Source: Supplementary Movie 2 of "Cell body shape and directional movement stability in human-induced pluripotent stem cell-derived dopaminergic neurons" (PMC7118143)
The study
The authors differentiate human iPSCs into dopaminergic neurons, plate neurospheres on Matrigel-coated dishes, film neurons that have migrated out, and compare healthy-control cells with cells carrying a RELN deletion (RELN-del, from a patient or an isogenic line).

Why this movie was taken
It is an example of the automated image processing used to find the cell body in each frame. The printed label reads "sample no. 48", "RELN-del1", so the cell is RELN-del; which RELN-del line "RELN-del1" means is not stated. Single panel: grey is a phase-contrast cutout (244 x 244 pixels) around one tracked cell; the blue overlay appears to be the detected cell-body region. Nuclear GFP was used for tracking but is not evidently displayed. The cutout probably follows the cell, so its displacement may not be visible. Frames were taken every 15 min, in a series described as 42-54 h after plating; 50 frames span about 12 h. No clock or scale bar is printed.

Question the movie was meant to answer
Can the cell-body region of one migrating neuron be outlined automatically in each frame, and what shape and orientation does it have over time?

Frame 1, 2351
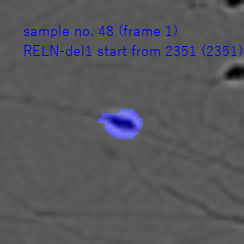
This is a human iPSC-derived dopaminergic neuron that has left its neurosphere and is migrating over Matrigel among the neurites of other cells. In other migrating neurons, a leading process explores and grips the substrate, microtubules and dynein draw the nucleus toward the centrosome, and actomyosin contraction helps bring the soma forward, so the cell body tends to stretch and then round up as it advances. Reelin, a secreted glycoprotein, normally acts through ApoER2 and VLDLR to phosphorylate Dab1, which influences the cytoskeleton and adhesion and so helps orient migration. This cell carries a RELN deletion, and the experiment asks what shape and orientation its soma adopts and how steadily it holds them.

At the start the neuron is polarised: its compact soma is elongated and tapers at one pole, in line with a thin neurite, while fine processes run away from the opposite pole. This suggests a bipolar cell, though phase contrast cannot show which neurites belong to it. The tapered pole may carry the leading process, but one frame cannot reveal direction of travel. The detected region extends beyond the dense soma, probably including its phase halo, so its outline overstates the cell's width.

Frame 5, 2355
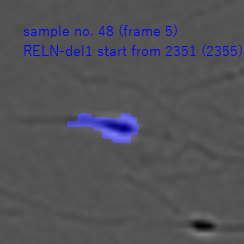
Over about an hour, the neuron becomes more strongly polarised while its soma moves toward the tapered pole. That pole lengthens step by step into a thick proximal process, with the dense soma at its blunt rear, turning a compact cell into a teardrop. This fits a leading process filling with cytoplasm, probably with microtubules and organelles, as in other migrating neurons. The soma's own stretching under traction would look similar, and unlabelled phase contrast cannot separate the two.

The main step comes in the first 15 minutes. Neurites on both sides, a branch point and a dark patch shift together toward the blunt end by about two thirds of the dense soma's length; later steps are smaller. The tapered pole is therefore probably the leading one, although drift of the whole neurite network could contribute and a neighbouring cell moves on its own.

The same pole remains dominant, but its process is not rigid. It bows and tilts steeply in the third step, then straightens in the fourth, consistent with changing adhesion or tension.

The detected region now includes the proximal process, so its greater elongation and angle partly describe the process rather than the soma.

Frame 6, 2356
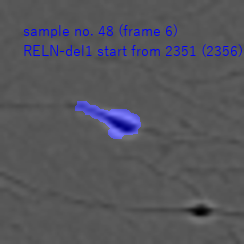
The neuron moves forward and swings its soma sideways while its distal neurite stays put, so the thick proximal process now slopes between them. The thin neurite keeps its orientation. Relative to the soma, it and most surrounding neurites shift rearward by about two thirds of the dense soma's length, and sideways by a little under half. Because the cutout probably follows the cell, this suggests that the soma advanced obliquely across the field while the neurite remained anchored, leaving a bend where process meets neurite.

The soma's long axis has turned with the process, as expected if the two are mechanically coupled under tension. Altered adhesion or pull from a process at the blunt pole, where a short dark segment is now clearer, could probably produce the sideways part. Shared movement of the neurite network is an alternative.

The process has not clearly lengthened, so advance came without new extension, and it supports travel toward the tapered pole. The neighbouring cell shifts only sideways relative to the soma, so it probably advances along its own neurite at the same pace. Polarity persists even as orientation changes within 15 minutes.

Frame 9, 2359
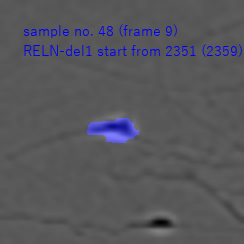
The neuron takes up its thick proximal process and then starts to draw it out again, probably one cycle of soma translocation. Over about 30 minutes the process shortens until the dense soma almost meets the thin neurite, leaving a compact spindle; 15 minutes later the same pole has broadened into a short, thick taper. Bends in the nearby neurites shift toward the trailing side, strengthening the case for advance toward the tapered pole, as when actomyosin pushes a nucleus into a swollen leading process. Simple process retraction, or remodelling of those neurites, remains possible.

The soma also swings back sideways, now sitting at the crest of an arc with neurites sloping away from both poles. This suggests shifting adhesion or opposing pulls; its rear bends toward the trailing neurite. The axis tilts again midway before levelling, so polarity outlasts orientation.

The neighbouring cell slides along its own neurite the same way, so it is a poor reference point. The detected region's rounding at the spindle stage is exaggerated by the phase halo.

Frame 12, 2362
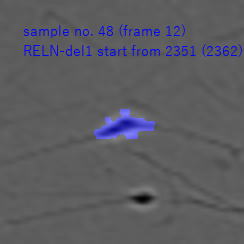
The neuron rounds into a compact, nearly symmetrical spindle, then within about 15 minutes stretches along both poles, probably as its soma is pulled between two attached processes. The short taper I read as the start of renewed extension did not persist: it shortened before this stretch began.

The soma now bends at its crest. A thick, dense limb runs into the leading neurite, and a thinner taper joins a clearer trailing neurite. Both neurites have straightened from a shallow arc, consistent with greater tension. Over the last 30 minutes, small dark spots and background neurites shift toward the trailing side by about one dense-soma length, supporting advance toward the original tapered pole. The new rear taper could therefore be a tail still gripping the Matrigel, although active extension under opposing traction, with network drift, would look similar.

The neighbouring cell also changes shape and comes closer, then separates slightly, without visible contact. The small lobes on the detected region are probably halo rather than membrane protrusions.

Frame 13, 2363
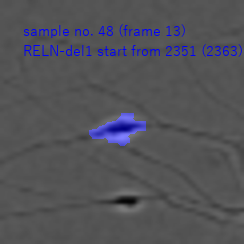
The neuron straightens its bent soma within 15 minutes, gathering the dense material that had filled the leading limb into one thick central spindle. The leading limb is now a thinner, paler taper, while the trailing taper stays dense and nearly in line. Overall soma length changes little, so this is mostly internal redistribution, probably of the nucleus and cytoplasm as cortical tension is rebalanced.

The leading neurite bows again, suggesting that the tension I inferred from its straightening was partly released. Soma advance into the limb or withdrawal of cytoplasm from it could produce the same shape. A nearby dark patch shifts slightly toward the leading side, opposite to the earlier shift, so this step does not support further advance.

The neighbour moves farther in that direction and draws out a taper at its leading pole. Finer neurites look clearer, including one meeting the trailing neurite, but focus may explain that, and a crossing cannot be told from a branch.

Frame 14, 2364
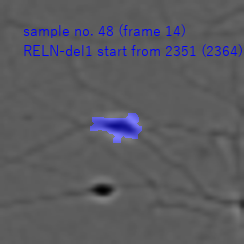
The neuron tips its soma within 15 minutes and shifts its dense bulk toward the pole I have been calling trailing, probably because pull has strengthened on that side. That end bends into line with an oblique neurite that previously passed beside the cell, while the former trailing neurite looks fainter. The neuron could be transferring traction to another branch, or simply sliding onto a neighbour's neurite as a track.

The opposite limb becomes broad and pale, and its bowed neurite straightens, as expected if the soma pulls away while the neurite stays anchored. Neurite crossings and the dark patch shift together toward the former leading side, suggesting the soma stepped backward and sideways. With the previous small step, this makes "leading" and "trailing" provisional: the cell may reverse direction.

The neighbour shows a clearer translocation: it moves farther than these crossings, toward its taper, and rounds up as that taper disappears, consistent with the soma filling its leading process.

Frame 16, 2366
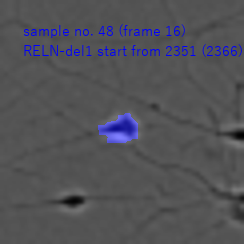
The neuron gathers itself into a short, lopsided wedge and steps back toward its original leading side, so the reversal I suggested did not continue. Most of the shortening occurs in the first 15 minutes, as the pale leading limb condenses into a short taper; over the next 15 the rear widens into a blunt, two-cornered end. The leading-side neurite crossing and the dark patch shift modestly rearward, consistent with a small forward step, probably by actomyosin contracting the rear as attachments change.

The former trailing neurite now runs clear of the soma, joined to the strand passing beside it. It has either detached or was never this cell's own. The oblique neurite remains near the lower rear corner but has become wavy, weakening my inference of strong pull there. Approaching somata at its far end could have slackened it.

The neighbour keeps advancing and regrows its leading taper, suggesting another translocation cycle. The tracked cell's detected region includes a bright halo beneath it, exaggerating its width.

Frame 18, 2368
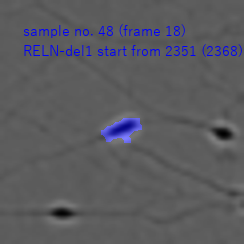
The neuron resolves its blunt, two-cornered rear into a straight, compact spindle and edges forward, probably as competing pulls on the soma collapse onto one axis. After the first 15 minutes the rear still forks while the soma tapers into a thick leading-side process. By 30 minutes the fork is gone and the dense body lies in line with that neurite.

Behind the soma, a kink in the oblique neurite, a dark patch and nearby branches shift rearward together by about two thirds of the dense soma's length, and swing sideways and back on the way. This suggests that the soma continued forward, with a transient sideways excursion. On the leading side, the crossing that nearly touched the soma is no longer there and another lies well ahead; neurites may have slid locally, and they cannot be matched securely. Network movement could contribute.

The oblique neurite straightens again, so any slackening there was temporary; its ownership is unproven. Behind, another neuron approaches along the strand passing beside this cell. The lower neighbour loses its leading taper and becomes oval again, consistent with repeated translocation cycles.

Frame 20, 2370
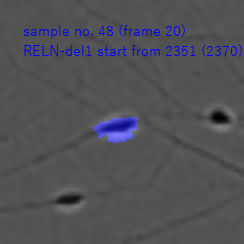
The neuron keeps stepping forward while its soma lengthens and flattens toward the horizontal of its arched neurites. Neurite landmarks on the leading side and on the strand behind shift rearward, mostly in the first 15 minutes and by about one dense-soma length in all, and the leading-side crossing neurite now meets the cell near its front pole. Soma translocation driven by rear actomyosin would fit, though network drift could contribute.

The leading neurite first bows, then straightens and looks darker, as if slack left by the advancing soma were taken up as tension. The oblique neurite swings from beneath the soma to its rear, first hooked, then straight, and may now act as the trailing anchor; continuity is unproven.

The neuron behind keeps pace and rounds up, and the lower neighbour advances, then stretches obliquely, so nearby cells share this direction. Bright halo beneath the soma inflates the detected region's width, masking some elongation.

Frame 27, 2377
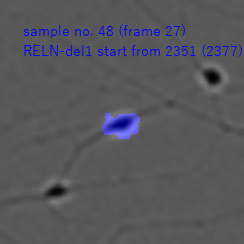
The neuron extends, shortens and re-extends its leading process, then gathers into a compact oval, so its polarity persists without one clean translocation. It first stretches along both poles, shortens to a dense soma with a thin process by about 45 minutes, then fills a thick leading taper again. That taper disappears over the last 30 minutes while the rear neurite's junction with a crossing strand comes closer to the soma. This favours recoil or cytoplasmic withdrawal over a forward step, unless the network itself moved.

The lower neighbour approaches the leading process, lines up with it, then separates sideways. The process is left sharply bent toward that cell, probably because it adhered to the neighbour or its neurite and was dragged; lost traction could help explain the recoil. Contact cannot be proven in phase contrast.

The rear neurite now kinks at the crossing, as if tethered there, supporting its role as a trailing anchor. The neuron behind turns onto an oblique strand, stretches and rounds up, so it no longer shares the tracked cell's direction.

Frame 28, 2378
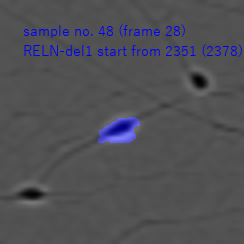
The neuron stretches its soma again, from a compact oval into a tapered spindle in line with its leading process, probably because tension along that process has risen. The lower neighbour moves farther away and flattens along its own track, and the process end stays close behind it. Meanwhile the sharp bend opens into a longer, smooth arc. This supports adhesion to the neighbour or its neurite, with towing, although the process could also be growing along a shared path.

The soma itself does not clearly advance. The rear crossing and the strand through it hardly move, drawing only slightly toward the soma, while a bend in a lower neurite shifts rearward. Landmarks that disagree point to local sliding or remodelling of neurites rather than a step by the cell, so the stretch probably comes first without translocation.

The rear neurite now appears to run straight through the crossing toward the neuron behind, which weakens my reading of the kink as a tether. That neuron has come closer, so its divergence was temporary. Sharper focus may explain some newly visible neurites.

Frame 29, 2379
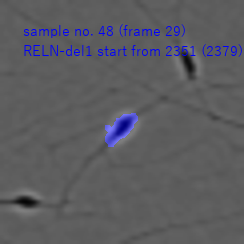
The neuron swings its soma steeply into line with its leading process, probably because tension along that process now pulls at a new angle. The process pivots and its arc largely straightens while its visible length stays about the same, so this looks like re-aimed traction rather than outgrowth. The rear crossing, the dark patch and other neurites shift together by a fraction of a soma length, consistent with a small sideways and forward step, or with network movement.

The process now meets the neighbour's trailing neurite well behind that cell's soma, as the neighbour moves off and its rear neurite darkens. This corrects my towing idea: attachment to the neurite, or a simple crossing, fits better than a grip on the soma. A fine neurite stays near the old direction, forming a fork that may be a second branch.

The neuron behind stretches and backs away along its oblique strand. The detected region narrows mainly because it drops the halo underneath.

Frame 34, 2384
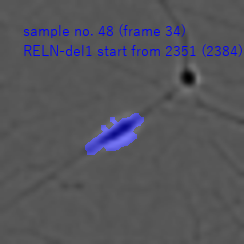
The neuron realigns its whole axis and then stretches, probably because its leading process is zippering along the neighbour's trailing neurite or being towed by it. As the neighbour migrates out of view, the sharp junction with its neurite swings forward and opens into a nearly straight line. For about 45 minutes the process mainly pivots; over the last 30 minutes it visibly lengthens. The soma narrows, tilts less steeply and refills a thick leading taper, as expected if tension along the process rises. This fits the neurite-attachment reading better than simple crossing, though growth along the neurite is possible.

The soma does not advance with this pull. In the second step, neurites on both sides shift toward the leading side by roughly two thirds of the dense soma's length, suggesting that the soma slipped back, or that the network was dragged forward; afterwards it changes place little. The rear node keeps its distance from the soma throughout, so it slides relative to the strand it seemed to cross, and a gap appears between them. It may be a swelling of this cell's trailing neurite, and a fixed tether now looks less likely.

The neuron behind rounds up abruptly, then approaches that node, ending its retreat. The detected region's halo switches sides of the soma, so its broadening is not cell spreading.

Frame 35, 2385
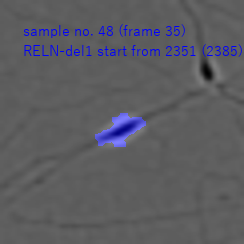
The neuron steps forward by shortening into its thick leading taper while its trailing process draws out behind it, as expected of soma translocation. Within 15 minutes the soma becomes a shorter, less steep spindle. Several background neurites and the strand behind shift rearward together by about a third of the previous soma length, so this is probably advance rather than withdrawal of the taper, although network drift could contribute.

The rear node no longer keeps its distance from the soma. It shifts with the network and now appears as a bend in a longer, darker trailing process, which suggests that this point is again holding or sliding little as the soma pulls away. The neuron behind barely moves relative to that network, but it changes from round to a teardrop pointing toward the trailing process.

Ahead, the single leading line now splits into two nearly parallel strands. Partial unzipping from the neighbour's neurite, or a branch, would fit, but sharper focus may have revealed an existing fork.

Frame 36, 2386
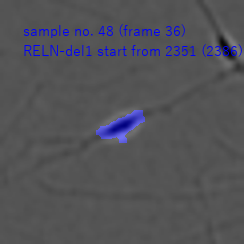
The neuron steps forward again, and farther, with its soma length and tilt nearly unchanged, as expected if its rear is contracting or its leading process is pulling while shape is held. Background neurites and the strand behind shift rearward and sideways together by well over half a soma length in 15 minutes. The leading fork comes close to the front of the soma, which suggests travel along fixed strands, although network drift could contribute.

The trailing process lengthens by a similar amount, while the rear node stays with the network. This strengthens the reading that it is an anchor. A new dark swelling with a slight kink appears between them, perhaps cytoplasm left in a thinning tail.

The fork's arms now diverge widely, favouring a real branch or partial unzipping from the neighbour's neurite over sharper focus. The soma may soon have to favour one arm. The neuron behind elongates but barely moves relative to its strand, so it does not follow. The detected region narrows by losing halo.

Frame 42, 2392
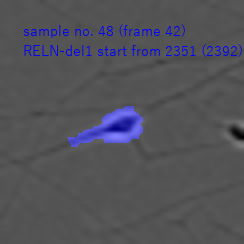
The neuron makes a long run forward, committing to the lower arm of its leading fork and then refilling that arm as a thick leading process. Background neurites shift rearward by roughly three dense-soma lengths in an hour and a half, in unequal steps, which suggests saltatory travel along the strand, although network drift may add to it. For roughly the first 45 minutes the cell advances as a compact spindle while its tilt changes. The fork's junction then reaches the soma, leaving the upper arm meeting or passing its flank. Over the last 30 minutes, a thick taper grows from the front while the dense body stays behind as a blunt wedge. This resembles the earlier teardrop and suggests that the cell is preparing another translocation.

The trailing process remains long and straight, consistent with continued anchorage. A lower neurite that first lay clear of the cell now meets its rear corner through a sharp hook. The advancing soma probably snagged it, though a simple crossing or a second rear branch remains possible.

Another neuron appears below, changing from round to teardrop-shaped; much of its displacement follows the network's, so its own travel is uncertain. Halo inflates the detected region's width, while the included taper adds length.

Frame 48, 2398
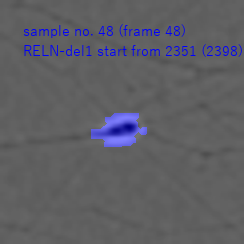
The neuron completes the translocation it seemed to be preparing, moving along its leading process past a neurite crossing that lay well ahead of it. Over the first 45 minutes the thick taper shortens as the crossing approaches the soma; the oblique strand then emerges on both sides of the cell body. Rear contraction pushing the soma into the process would fit, though network drift may add to the apparent distance.

The upper arm of the old fork now runs clear of the soma as a separate, bent strand, so it was probably another cell's neurite, not the real branch I favoured.

Behind, the sharp hook opens into a longer line, forming a V with the upper trailing neurite just behind the soma. This persistent link makes simple crossing less likely: two tail branches, or a snagged strand under tension, fit better.

The leading taper thins, thickens and lengthens, then shortens in the last 15 minutes without a comparable shift of the rear V, suggesting partial cytoplasmic withdrawal.

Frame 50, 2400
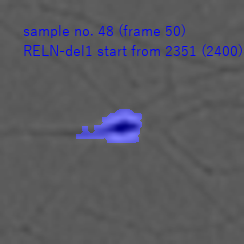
The neuron refills its leading process within 15 minutes, so the withdrawal I suggested was brief. Its two-lobed dense body merges into one mass with a blunt rear and a longer front taper. The leading neurite levels and the soma tilts slightly less, probably as traction pulls them onto one axis. The last frame repeats the image before it, so what the cell did in the final 15 minutes is unknown.

The rear V opens as its lower arm swings away, and its apex now lies behind the soma across a faint gap. This weakens the persistent link I inferred: the tail may have slipped, detached or thinned beyond contrast, perhaps letting the soma realign. Upper neurites shift rearward but some lower ones shift forward, so network deformation could mimic an advance.

Over about 12 hours, the neuron largely keeps its leading pole while its tilt and shape fluctuate. In earlier work, RELN-deleted human dopaminergic neurons as a population wandered more than controls (PMC6052151), but one cell cannot show whether RELN loss causes this instability. The region's narrow front projection partly outlines the process, and its small side lobe is not evidence of a branch.

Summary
This RELN-deleted dopaminergic neuron probably migrates as other neurons do: a leading process grips and pulls, then the soma and nucleus follow through motor traction and actomyosin contraction (PMC7490296), although none of these molecules was imaged here. During the first hour the neuron drew out a thick leading taper while stepping forward, and it largely took that taper up by about 2 h as it advanced further. It rounded and stretched, slipped back by over half a dense-soma length around 3–3.25 h, then moved forward again to 4.75 h. From about 6.5 to 8.25 h the leading process met a neighbour's trailing neurite and the soma turned steeply into line with it, without advancing; near 7.5 h it appeared to slip back. The fastest run followed, about four to five dense-soma lengths between 8.25 and 10.25 h, while the trailing process lengthened behind. The neuron followed one of two strands ahead, refilled its leading process, and passed a neurite crossing by 11.75 h. By 12 h it was nearly level, with a blunt rear; the final frame repeats that image. Because the cutout follows the cell, travel is inferred from background neurites and could include network drift.

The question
The movie answers this partly. One cell-body region is outlined in every frame, so automated detection works for this neuron, but the region does not match the soma margin. At 2351 and 2400 it takes in wide halo, at 2400 it also includes the leading process, and at 2385 side lobes surround a slender soma. Over the movie the outlined area varies more than 2.5-fold, while the dense body varies less than twofold. The dense body is compact at 2351, bent or spindle-like around 2362–2363, flattened at 2370 and slender at 2385. Its axis turns from about 20 degrees one side of horizontal early on to about 50 degrees the other side at 2379–2380, then nearly levels by the end, while the leading pole is largely kept. Shape and orientation trends are therefore readable, but width, elongation and angle are biased. The healthy-control cell in the companion movie is rounder and its dense axis varies less (standard deviation about 6 degrees, against 18 here). One cell of each kind cannot show an effect of RELN loss. In earlier work, RELN-deleted neurons wandered more as a population (PMC6052151).

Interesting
First, the neuron turned and stretched as its leading process aligned with a departing neighbour's neurite (2377–2384), yet its soma did not move forward until afterwards. Neighbours may steer it by zippering or towing before translocation begins. I am moderately sure of the association but not of the contact. Sparse membrane labels, blocking of N-cadherin or NCAM, and laser cutting of the neurite would test it.

Second, the leading taper repeatedly filled and shortened, sometimes without a forward step (2370–2377, 2392–2400). Cytoplasmic flow and nuclear translocation may be only loosely coupled. Leading-process length is also more variable in mouse dopaminergic neurons lacking Reelin signalling (PMC6349407), so the trait is worth comparing across genotypes. I am fairly sure of the shape cycles and less sure of the cause. Imaging the nucleus, centrosome and myosin II together, with dynein or myosin inhibition, would separate them.

Third, a rear node moved with the network as the trailing process lengthened (2385–2386), and near the end a gap appeared behind the soma. Tail adhesion may set the timing of advance and realignment. My confidence is low to moderate, because ownership of these neurites is unproven. Paxillin and membrane imaging, plus laser severing of the tail, would test it. Bath-applied Reelin may not help: in patient-derived RELN-deleted neurons it reduced migration distance and left directionality unchanged (PMC6052151).

